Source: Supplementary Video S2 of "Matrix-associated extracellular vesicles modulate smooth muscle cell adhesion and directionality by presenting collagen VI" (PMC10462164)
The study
The authors culture human vascular smooth muscle cells (VSMCs) and ask how the extracellular matrix protein fibronectin and the actin cytoskeleton relate to secretion of small extracellular vesicles, and what these vesicles do to cell adhesion and movement.

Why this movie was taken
It examines filopodia, thin cell protrusions, in living cells. VSMCs were co-transfected with Myo10-GFP (green, myosin-10, used as a filopodia marker) and CD63-RFP (red, a marker of multivesicular bodies, the late endosomes that can release small vesicles). Single two-colour view, spinning disk confocal; no drug treatment is mentioned. The methods describe fibronectin-coated glass-bottom dishes at 37°C. The frames carry no clock or scale bar; the general methods give one image per minute for 20 min, which does not fit the 121 frames, so the interval is unknown. The identification rests on the colours and text, as the file has no descriptive caption and the paper uses the label S2 for more than one movie.

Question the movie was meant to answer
Where are CD63-labelled compartments relative to the filopodia, and do they move there, and if so in which direction?

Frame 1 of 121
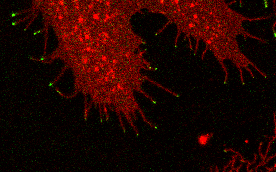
These vascular smooth muscle cells extend two broad lobes, fringed with filopodia, over what is probably a fibronectin-coated surface. In other cells, each filopodium is a bundle of parallel actin filaments growing at its tip, and myosin-10 walks outward along the bundle, gathers at that end and can carry integrins that probe the matrix. CD63 is a tetraspanin of late endosomes and multivesicular bodies, whose fusion with the plasma membrane releases their internal vesicles as exosomes. The movie asks whether these compartments approach or enter filopodia, and in which direction they travel.

At the start, the two markers are largely segregated. Myo10-GFP caps many filopodial tips, with especially strong spots along one flank of the larger lobe. CD63-RFP labels scattered puncta in the cell body, probably multivesicular bodies, some near the leading margin and filopodial bases. It also fills the lobes diffusely and traces the shafts, probably because some overexpressed CD63 sits in the plasma membrane, so labelled shafts alone do not show endosomes inside them. No distinct compartment is clearly visible within a shaft yet. The branched CD63-positive strands away from the lobes carry little Myo10 and may be a neighbour's retraction fibres; the isolated bright body nearby could be shed membrane or debris. One frame cannot reveal direction or secretion.

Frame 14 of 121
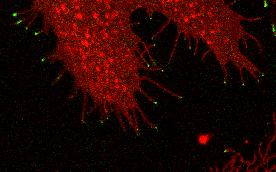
The larger lobe is remodelling its filopodia unevenly, extending them on the flank facing the smaller lobe and withdrawing them on the opposite flank. In the gap, short stubs lengthen into crossing filopodia with Myo10 at several tips, and one from the smaller lobe elongates mainly late in the interval. This fits actin assembly at the tips outpacing rearward flow, with myosin-10 kept at the growing end. On the far flank, the looped filopodium recoils to a stub and neighbours shorten, probably after losing adhesion. Longer filopodia near the lobe's front barely change length, suggesting that they are anchored or that assembly balances rearward flow.

CD63 compartments rearrange within the cell body, but their crowding prevents following most individually, so no net direction is established. None clearly enters a shaft; the new shafts' even CD63 label again fits plasma membrane. The branched strands hardly move, supporting the idea that they are passive, attached retraction fibres.

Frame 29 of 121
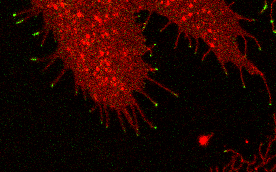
The larger lobe now spreads into the gap by pushing its body edge forward among filopodia it had already extended. The margin advances, mainly late, while several Myo10-capped tips hold nearly still or draw back slightly, so the shafts shorten largely from their bases. This suggests a lamellipodial sheet, probably of branched actin, filling in between them, with the tips perhaps serving as anchors. The opposite flank reverses its withdrawal and sends out several filopodia with strong Myo10 at their tips. The smaller lobe tapers as its leading filopodium lengthens markedly, while its long filopodium in the gap shortens, so growth is controlled filopodium by filopodium.

A CD63 compartment now appears inside a shaft. Early on, a bright punctum emerges among the front filopodia, moves outward until about frame 20, then rests about halfway to the Myo10-marked end until frame 27 and disappears. That end holds still, so growth did not carry it. Two shafts converge here and overlap could add brightness, but the punctum travels along one while the other stays visible beside it. Fusion, return or loss of focus could explain its loss, so secretion is not shown. The newly advanced strip holds few puncta, so spreading does not visibly require them there.

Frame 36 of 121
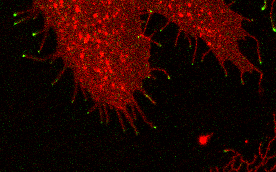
The larger lobe keeps filling in its gap-facing margin: the bays between filopodia close until the edge is nearly straight, as expected if branched actin is building a sheet between existing bundles. Individual filopodia still turn over independently. The longest one on this flank collapses abruptly at the start, probably through lost adhesion, while its neighbour grows into a curved one. Another appears to buckle near its end: its Myo10 cap swings back, and Myo10 then lies along the shaft rather than at the tip. Folding of the bundle explains this better than motor-driven transport, since myosin-10 walks outward.

Near the cleft, a filopodium lengthens until its Myo10 tip overlaps the larger lobe's margin, so the lobes probably touch, although one may simply pass over the other. The smaller lobe's leading filopodium reverses its growth late, kinking and losing its clear Myo10 cap, while a far-flank filopodium on the larger lobe extends with Myo10 concentrated at its tip.

CD63 compartments still shuffle within the body, and none clearly enters a shaft.

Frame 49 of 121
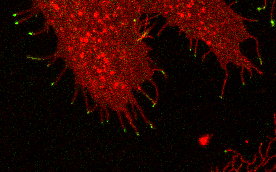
The gap-facing flank pauses its spreading: its margin withdraws slightly near the cleft, leaving shafts and stubs exposed, while filopodia remain active. Below, a Myo10-tipped stub grows into a curved filopodium whose tip meets its neighbour's at about mid-interval. The tips then stay together, forming a loop, and a far-flank filopodium similarly extends to a neighbour's tip. The tips may have adhered to each other or to a shared matrix site.

In the cleft, thin processes converge, and Myo10 appears along their shafts as well as at their ends. Overlapping or folded bundles could explain this, as could motors in transit. The smaller lobe retracts its old leading filopodium, then lengthens another with Myo10 at its tip; growth slows at the end. The larger lobe's front filopodia hold steady.

One CD63 punctum becomes distinct just inside the margin at about frame 44 and moves outward over two frames to the base of the loop's straighter filopodium, where it brightens and stays to the end. It is probably a multivesicular body delivered to the base; it does not yet enter the shaft, so neither filopodial entry nor secretion is shown.

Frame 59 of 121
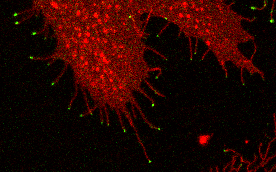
A CD63 compartment now enters another filopodium, on the gap-facing flank. The bright punctum at the base of the former loop's straighter filopodium stays put until frame 53, then in three frames reaches about two-fifths of the way to the Myo10-capped tip. It moves outward while the tip barely moves, so shaft growth did not simply carry it. Active transport is plausible, but the motor is unknown. By the next frame it has disappeared without reaching the tip. Fusion with the plasma membrane, return to the body or loss of focus could explain this, so secretion is not established. Like the earlier punctum in a front shaft, it stops short of the tip.

The loop opens as its curved filopodium swings free and later lacks a clear Myo10 cap, so that tip contact was transient. A front filopodium, previously stable, elongates steadily with Myo10 at its tip, fitting sustained actin assembly, then stalls and sways sideways. The smaller lobe's leading filopodium abruptly retracts, while its outer one bends back toward the lobe.

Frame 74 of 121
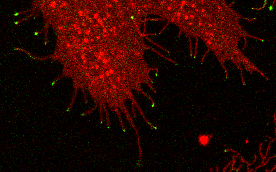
The lobe now spreads on its far flank as well. Its margin fills the bay around one filopodium while that filopodium's Myo10 cap stays put, so the shaft shortens from its base, again fitting a branched-actin sheet advancing past an anchored bundle. Just above, a neighbour lengthens while its compact Myo10 cap weakens and spreads along the outer shaft, so growth does not depend on a persistently bright cap. The long front filopodium has lost its hold: it bends, and its far end fades and reappears, probably swinging through the focal plane, so its apparent length changes are unreliable. Near the cleft, one filopodium curls and collapses, then two straight ones extend rapidly late on. The smaller lobe loses its looped filopodium and regrows one nearby with Myo10 at its tip.

CD63 appears in shafts twice more. On the filopodium entered before, a dimmer spot reaches mid-shaft and lingers at frames 61–63, then vanishes; it could be a second compartment or the first returning to focus. On the smaller lobe, a bright spot gathers behind its leading filopodium, then moves out along the shaft at frames 72–74, gaining on the slowly growing tip. A compartment is plausible, but that filopodium had just folded back, so bunched membrane is possible.

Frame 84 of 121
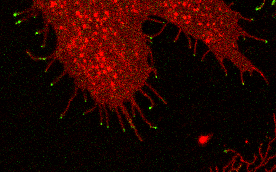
The long front filopodium, already detached at its end, now appears to collapse onto itself. Its far part fades and sways, then its reach drops abruptly and stays short, while Myo10 appears along mid-shaft instead of at the end. The missing length roughly matches a segment folded back to that Myo10 spot, so a hairpin explains this better than disassembly alone. The long curved filopodium on the far flank curls upward, then doubles over in a similar way, while a new Myo10-tipped one extends just below.

On the gap-facing flank, the lobe resumes spreading. Its margin bulges into the bays, and the straight filopodia that shot out near the cleft have gone; one late survivor seems to fold against the margin, perhaps to be absorbed by the advancing sheet. Lower down, a stub grows into a long straight filopodium without a strong Myo10 cap, then stalls.

On the smaller lobe, the CD63 spot that moved into the leading filopodium parks in its outer half throughout, short of the tip, even as the tip extends further late on. Such a stall suggests that the compartment, if it is one, is held in place rather than carried by growth. In the larger lobe, CD63 compartments stay clustered behind the advancing margin and none clearly enters a shaft.

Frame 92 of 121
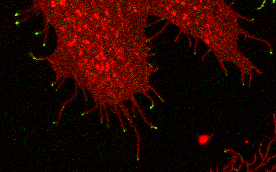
The far flank resumes spreading. Its margin swells around the short filopodia, mainly late in the interval, engulfing one shaft while a neighbour's Myo10 tip stays nearly fixed as its base is overtaken. This again fits branched actin advancing a sheet past anchored bundles. Few distinct CD63 puncta occupy the new bulge.

The collapsed front filopodium recovers, lengthening progressively as Myo10 disappears from mid-shaft and reappears at the end. A hairpin reopening would explain both changes, but regrowth with outward movement of Myo10 is also possible. On the smaller lobe, the leading filopodium kinks sharply, then loses its outer segment between late frames, while the outer filopodium grows and curves with Myo10 at its tip. The CD63 spot parked on that leading shaft lies at the bend as it forms and is gone one frame later, without having reached the tip; refocusing or dispersal of folded membrane could explain this as well as fusion. In the cleft, two straight filopodia now span the lobes, suggesting contact, though overlap would look similar.

CD63 compartments remain grouped in the larger lobe's interior; none clearly enters a shaft there, including the re-extending one.

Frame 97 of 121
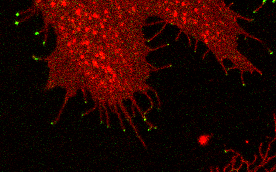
The larger lobe's far flank completes its spread: the sheet widens into a broad, angular margin that swallows the short filopodia. Unlike earlier caps that held still, their Myo10 tips move outward with the corner, then disperse and vanish as it draws back slightly, probably because the bundles merge into the sheet. Nearby, the long curved filopodium straightens while its tip barely moves and its base is overtaken, suggesting an anchored bundle under tension.

On the gap-facing flank, two stubs grow steadily into filopodia with Myo10 at their tips, fitting sustained actin assembly there. Below, a hooked filopodium uncurls until its Myo10 end meets its neighbour's shaft, though overlap would look similar. The long front filopodium swings toward the gap, shortens and loses its Myo10 cap early; retraction or movement out of focus could explain this.

CD63 compartments gather into an elongated cluster in the larger lobe, perhaps along microtubules. The new margin holds few, and none clearly enters a shaft.

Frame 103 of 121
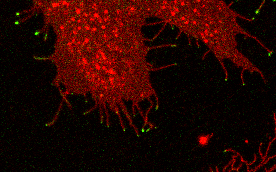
The larger lobe trades territory: its far flank gives back some of what it had just gained, while the sheet at the lower gap-facing corner pushes out around the bases of the hooked and curved filopodia, filling the bay between them. On the far flank the margin withdraws early, exposing more of a Myo10-tipped filopodium's shaft, and that filopodium's Myo10 later spreads from the cap along the shaft. At the lower far corner, a Myo10-tipped process abruptly swings out late and crosses the long curved filopodium, losing its bright tip one frame later. So quick a release suggests that an existing bundle came free under tension rather than grew anew; at least one bundle may therefore have persisted at this edge instead of merging fully into the sheet, as I suggested earlier.

Higher on the gap-facing flank, the two growing filopodia lengthen early and then stall. The long front filopodium drops sharply in reach at the start with Myo10 mid-shaft, then holds steady and ends Myo10-tipped, so another folding episode is plausible. The smaller lobe loses its forked connection as one filopodium lengthens.

CD63 compartments stay clustered in the interior, with few near the withdrawing margin and none clearly entering a shaft.

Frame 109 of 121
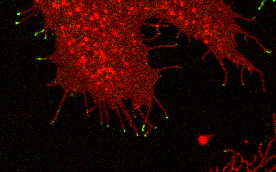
The larger lobe keeps advancing on its gap-facing flank, now also higher up, where the sheet pushes out around the base of the lower straight filopodium, mainly late, and forms an angular corner. That filopodium's tip moves outward less than its base is overtaken, again fitting a branched-actin sheet filling in along an existing bundle. Just below, a curved filopodium swings straight early, then elongates steadily with Myo10 at its tip, as expected for sustained actin assembly.

On the far flank, the crossing process disappears and the small opening near it fills late, probably as the sheet absorbs or covers it. Along the front, a stub extends until its end meets a neighbour's. The smaller lobe's leading filopodium also lengthens gradually, while processes in the cleft rearrange into a crossing pattern that could be contact or overlap.

CD63 compartments regroup into an arc in the interior, too crowded to distinguish clustering from fusion. None clearly enters a shaft, including the growing ones, so filopodial extension does not visibly require their entry.

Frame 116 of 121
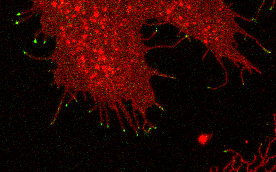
A filopodium of the larger lobe now bridges the gap: it lengthens early, then its Myo10 tip stays at the smaller lobe's margin while the shaft bows. That arrest suggests a tip contact, though overlap would look similar. In the cleft, the crossing processes separate late, leaving one with a free Myo10 tip.

Lower on this flank, growth reverses. The straight filopodium bends into a hook, then shortens as Myo10 appears along its shaft, which fits folding, and the newly formed corner at its base draws back. The curved filopodium that had been elongating kinks and collapses to a short process.

The smaller lobe's leading filopodium abruptly loses its reach around mid-interval, while a neighbour steadily elongates and curls toward the larger lobe. On the far flank, one Myo10-tipped filopodium lengthens and curves, while another swings out only briefly.

CD63 compartments loosen from their arc but remain in the interior. None clearly enters a shaft, including the bridging one, so this contact forms without visible endosome delivery.

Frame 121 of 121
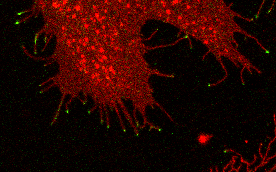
The larger lobe's far flank withdraws near its lower corner while two Myo10-tipped filopodia emerge there. Their tips move beyond the old margin before slowing, so retreat of the sheet alone does not expose them; actin assembly at the tips probably contributes. Just above, short filopodia lengthen late as Myo10 spreads down one shaft, and the curved filopodium loses its bright cap.

On the gap-facing flank, a stub elongates mainly in mid-interval while its Myo10 cap fades, again showing that growth can outlast a bright cap. The bridging filopodium keeps its Myo10 spot at the smaller lobe as its shaft straightens, strengthening the case for attachment. A short process now extends beyond that spot, although its lobe of origin is unclear. In the cleft, a free process curls and disappears.

CD63 compartments still shuffle in the interior, and none clearly enters a shaft. Across the movie, then, CD63 spots enter shafts only occasionally; the movements that can be followed run outward, none is seen to reach a Myo10 cap or return to the body, and secretion is not demonstrated.

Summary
The vascular smooth muscle cell lobes explore their surroundings with filopodia and spread between them by advancing sheets, probably built from branched actin. Times are frame numbers, because the interval is unknown. Myo10 caps many filopodial tips throughout, yet neighbouring filopodia grow, stall and retract independently. On the larger lobe, the gap-facing margin fills the bays between filopodia (14–36), pauses and partly withdraws (36–59), then advances again (74–84) and later at its lower corner (97–109). The far flank spreads in one bay (59–74) and broadly between 84 and 97, then gives ground by 103 and again by 121. Several tips hold still while the sheet overtakes their bases, suggesting anchored bundles. Other filopodia swing, buckle or apparently fold (29–36, 74–84, 97–103). Late on, a filopodium from the larger lobe reaches the smaller lobe and its Myo10 spot stays there (109–121), suggesting contact. CD63 compartments shuffle within the cell bodies throughout; a few CD63 spots move out onto filopodial shafts.

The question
The movie answers this partly. CD63 compartments lie mostly in the cell bodies, some near filopodial bases, while Myo10 marks tips (1, 36, 84, 121). Outward movement along a shaft can be followed three times. A punctum in a front filopodium moves out (15–20), rests about halfway to the tip and disappears after 27. The brightest case reaches a gap-facing filopodium's base by 46, moves about two-fifths of the way to a stationary tip (53–56) and is gone by 57; a dimmer spot lingers mid-shaft there (61–63). On the smaller lobe, a spot enters the leading filopodium (72–74) and stays until 85, although folded membrane could contribute. All stop short of the Myo10 cap, and none is seen to return. The favoured direction is therefore outward, but three cases are too few for a rule. Fusion, return or focus loss could each explain the disappearances, so secretion is not shown. Diffuse CD63 along shafts probably reflects plasma membrane, and dim compartments could have been missed.

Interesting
1. Filopodia may fold as well as disassemble. Reach drops while Myo10 appears mid-shaft (74–84), and later length and tip label recover together (84–92). This could reflect lost adhesion, compressive load or twist built up in the actin shaft, which buckles filopodia in other cells [PMC8960877]. Confidence is moderate, since focus changes and regrowth compete. Fast volumetric imaging with an actin label would test it.

2. Anchored filopodia may guide spreading. The sheet overtakes shafts whose tips stay nearly fixed (14–29, 59–74), although some tips move outward (92–97). Confidence is moderate for the pattern, low for guidance. Imaging integrin or paxillin at tips, inhibiting Arp2/3 and ablating single filopodia would test it.

3. Sustained filopodial growth may not need a bright Myo10 cap. One filopodium lengthens as its cap disperses (59–74), another as its cap fades (116–121). Existing formins or Ena/VASP might sustain assembly. Confidence is moderate for the pattern, low for mechanism, because focus affects brightness. Endogenously tagged Myo10 imaged with VASP, plus acute Myo10 removal, would test it.

